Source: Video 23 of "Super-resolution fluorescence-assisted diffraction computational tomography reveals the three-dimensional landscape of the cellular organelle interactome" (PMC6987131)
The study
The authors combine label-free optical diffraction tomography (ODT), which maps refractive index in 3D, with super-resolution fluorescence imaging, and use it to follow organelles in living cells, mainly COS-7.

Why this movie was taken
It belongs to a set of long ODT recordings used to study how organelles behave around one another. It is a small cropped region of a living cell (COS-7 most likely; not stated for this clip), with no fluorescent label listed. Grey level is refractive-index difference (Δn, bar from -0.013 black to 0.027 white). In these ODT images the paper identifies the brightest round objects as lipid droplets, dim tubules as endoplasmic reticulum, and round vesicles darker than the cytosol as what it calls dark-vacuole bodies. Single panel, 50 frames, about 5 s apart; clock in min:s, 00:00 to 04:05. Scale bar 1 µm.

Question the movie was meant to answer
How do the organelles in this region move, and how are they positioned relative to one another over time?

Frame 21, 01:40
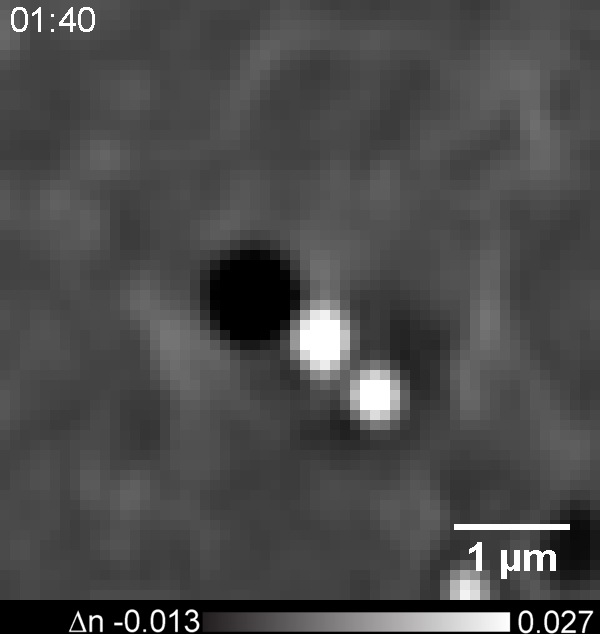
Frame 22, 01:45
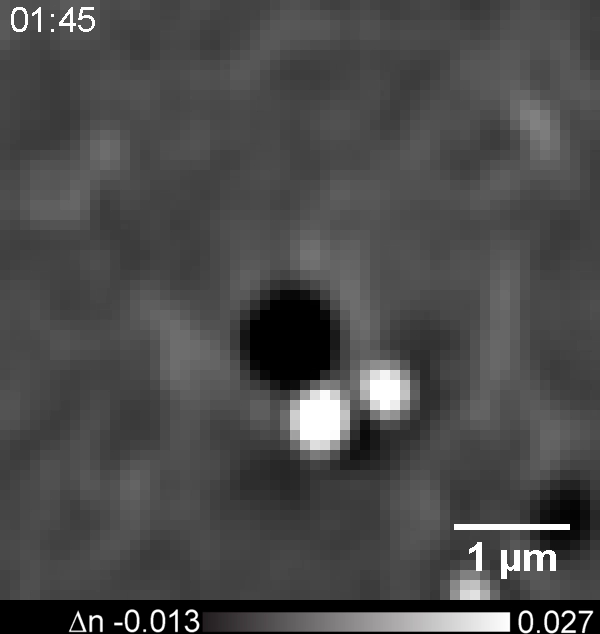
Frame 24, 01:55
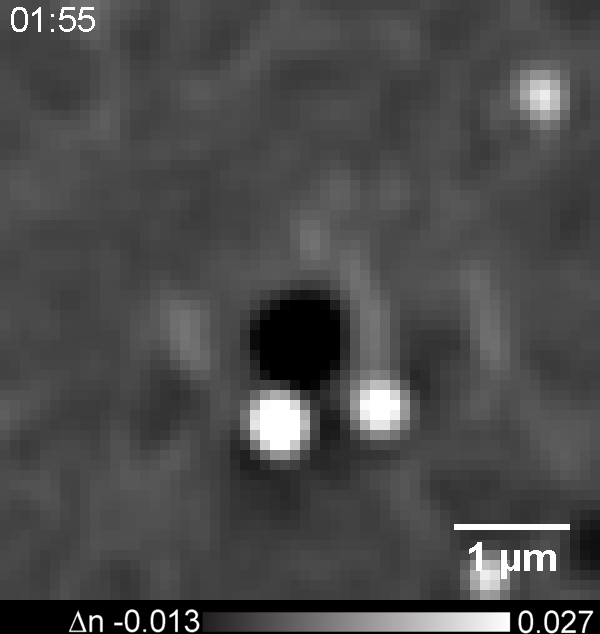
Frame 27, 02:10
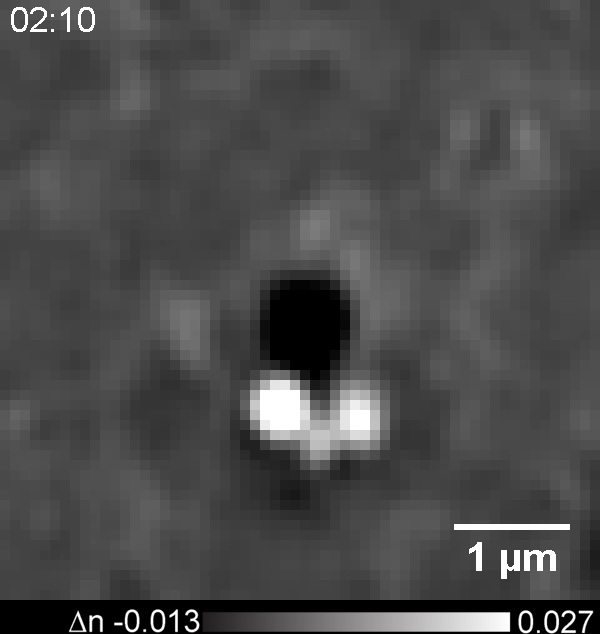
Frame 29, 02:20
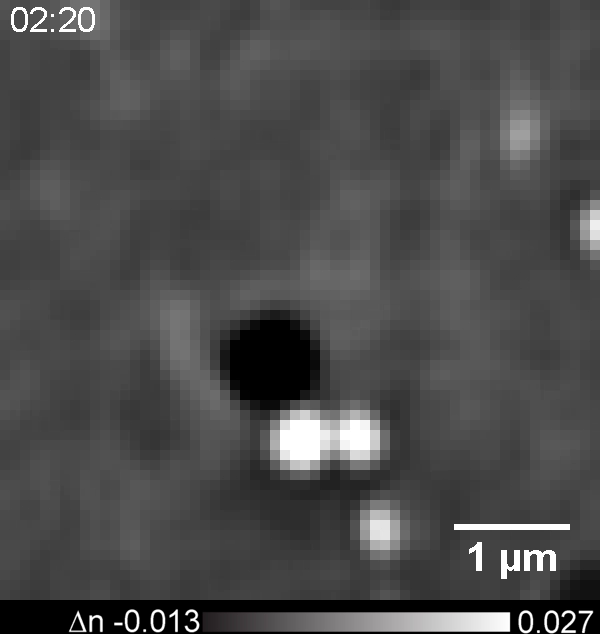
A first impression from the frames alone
Long-lived vacuole–droplet association that rocks, opens to a visible gap, and closes to its original spacing. Seen: centres stay about 0.7–0.8 µm apart for nearly 2 min while the contact point swings back and forth. They then widen to about 1.1 µm at 03:50 with cytosol between, and return to about 0.7 µm by 04:05. Steps of the two are correlated even with the gap open. Established: membrane contact proteins span tens of nanometres, so direct bridging cannot account for the open phase. Inference: intervening membrane, shared ER, or a confining pocket. The identity of the dark-vacuole body is itself unsettled, so its recapture of a droplet is worth pursuing.

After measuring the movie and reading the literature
Vacuole and fat droplet part, then touch again
A watery vacuole and a fat droplet stay side by side for about two minutes, part by about a third of a micrometre for some 25 seconds and touch again, as a second pair in another recording also does, but being moved about together in one small region of the cell would be enough to explain it.

What could not be shown comes first. Nothing in these label-free, single-plane movies tests a tether, and coupling while the gap is open is not significant: p = 0.125 on four steps here, p = 0.058 on 17 steps in Video 26. A model with shared local motion and no adhesion matches closeness and coupling together in up to 42% of runs.

What is seen is solid. A dark vacuole touches the larger of two lipid droplets at 01:40. Spacing is 0.71-0.75 µm at first and creeps to about 0.8 while the contact point swings, then rocks. From 03:40 the gap opens, to 1.06 µm centre to centre at 03:50, and at 04:05 spacing is 0.70 µm. Touching objects read as a 0.10 µm gap, so the real opening is about 0.3 µm for about 25 s. Field drift is at most one pixel per step, and depth offset cannot lengthen a projected distance. The rejoined state is seen in one frame, the last.

The pair's vertical steps correlate at 0.90, the horizontal ones at -0.15. The small droplet next door shares none of it. In Video 26 a second pair parts by 0.34-0.46 µm three times and rejoins each time; its steps are coupled, while 0 of 7 other droplets exceed r = 0.22, though these lie farther away. In Video 27 a droplet leaves and is not seen to return. So parting and rejoining occurs in 2 of 3 pairs followed, and no wider claim is made.

The source paper shows this movie as Fig. 5k and reports attachment of vacuole and droplet to different sides of one ER tubule for over two minutes 'before detachment'. The reclosure is not mentioned, and the montage ends on the rejoined frame without the open ones. The tubule that can be segmented stays beside the vacuole but on the far side from the droplet, 0.5-1.2 µm from the droplet edge in all 30 frames; unseen ER in another plane is not excluded.

Reversible droplet contacts with mitochondria (PMC10582609) and ER-linked co-motion of droplets and endosomes (PMC5115753) are published, so this is a new case of a known kind. What is left is a measured part-and-rejoin cycle and a correction to the 'detachment' reading. Inference: shared local motion is the simplest account; an intermediate link remains possible. Fast volumetric imaging with ER and droplet labels, against distance-matched non-partner droplets, would decide.

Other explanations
1. Real association through an intermediate (ER strand, membrane) that survives opening, about 25%. For: partner-only coupling in 2 of 2 pairs tested, repeated reclosure. Against: no bridge visible; open-phase coupling not significant (p = 0.125; 0.058); shared motion suffices.
2. The paper's literal version, both attached to opposite sides of one ER tubule, about 10%. For: a tubule stays by the vacuole. Against: the tubule segmented lies on the side away from the droplet, 0.5-1.2 µm from the droplet edge in 30 of 30 frames. Out-of-plane or low-contrast ER not excluded.
3. Projection, drift or focus artefact, about 3%: contradicted by checks.
4. Fully independent particles in one pocket, about 2%: their closeness alone IS reproduced when pocket centres coincide (P = 0.49-0.53) but the coupling is not (0 of 200 in each of 8 settings).

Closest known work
Nearest: PMC6987131 (source, opened): same pair, association over 2 min and 'detachment'; left as new are only the reclosure, its size and timing, and the coupling measurements.
PMC10582609 (opened, passages): reversible lipid droplet-mitochondrion interactions by single-particle tracking; different partner.
PMC5115753 (opened, passages): ER VMP1 puncta move in concert with droplets, mitochondria and endosomes, suggesting ER tethering; not a vacuole-droplet pair parting and rejoining.
PMC11124685 (opened, passages): Rab5-linked recruitment of early endosomal/multivesicular compartments to droplets in hepatocytes; passages read give no part-and-rejoin kinetics.
PMC7769837 (abstract only): droplet-mitochondrion contact described as 'kiss-and-run' or anchored.

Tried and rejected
Drift, shrinkage, depth projection: rejected. Independent confined particles: my first simulation was unfair, because its pocket offsets made particles too far apart; with coincident pockets closeness is reproduced and only coupling fails. A need for adhesion: not supported, shared motion alone is enough. Open-phase coupling: not significant in either movie. Link by the visible tubule: not seen in this plane. Video 27 automatic tracking: lost the droplet, discarded. Tests that cannot be run here: 3D position over time, ER/droplet/endosome markers, tether depletion, distance-matched non-partner droplets. Eight title/abstract searches found no report of vacuole/endosome-droplet reclosure.

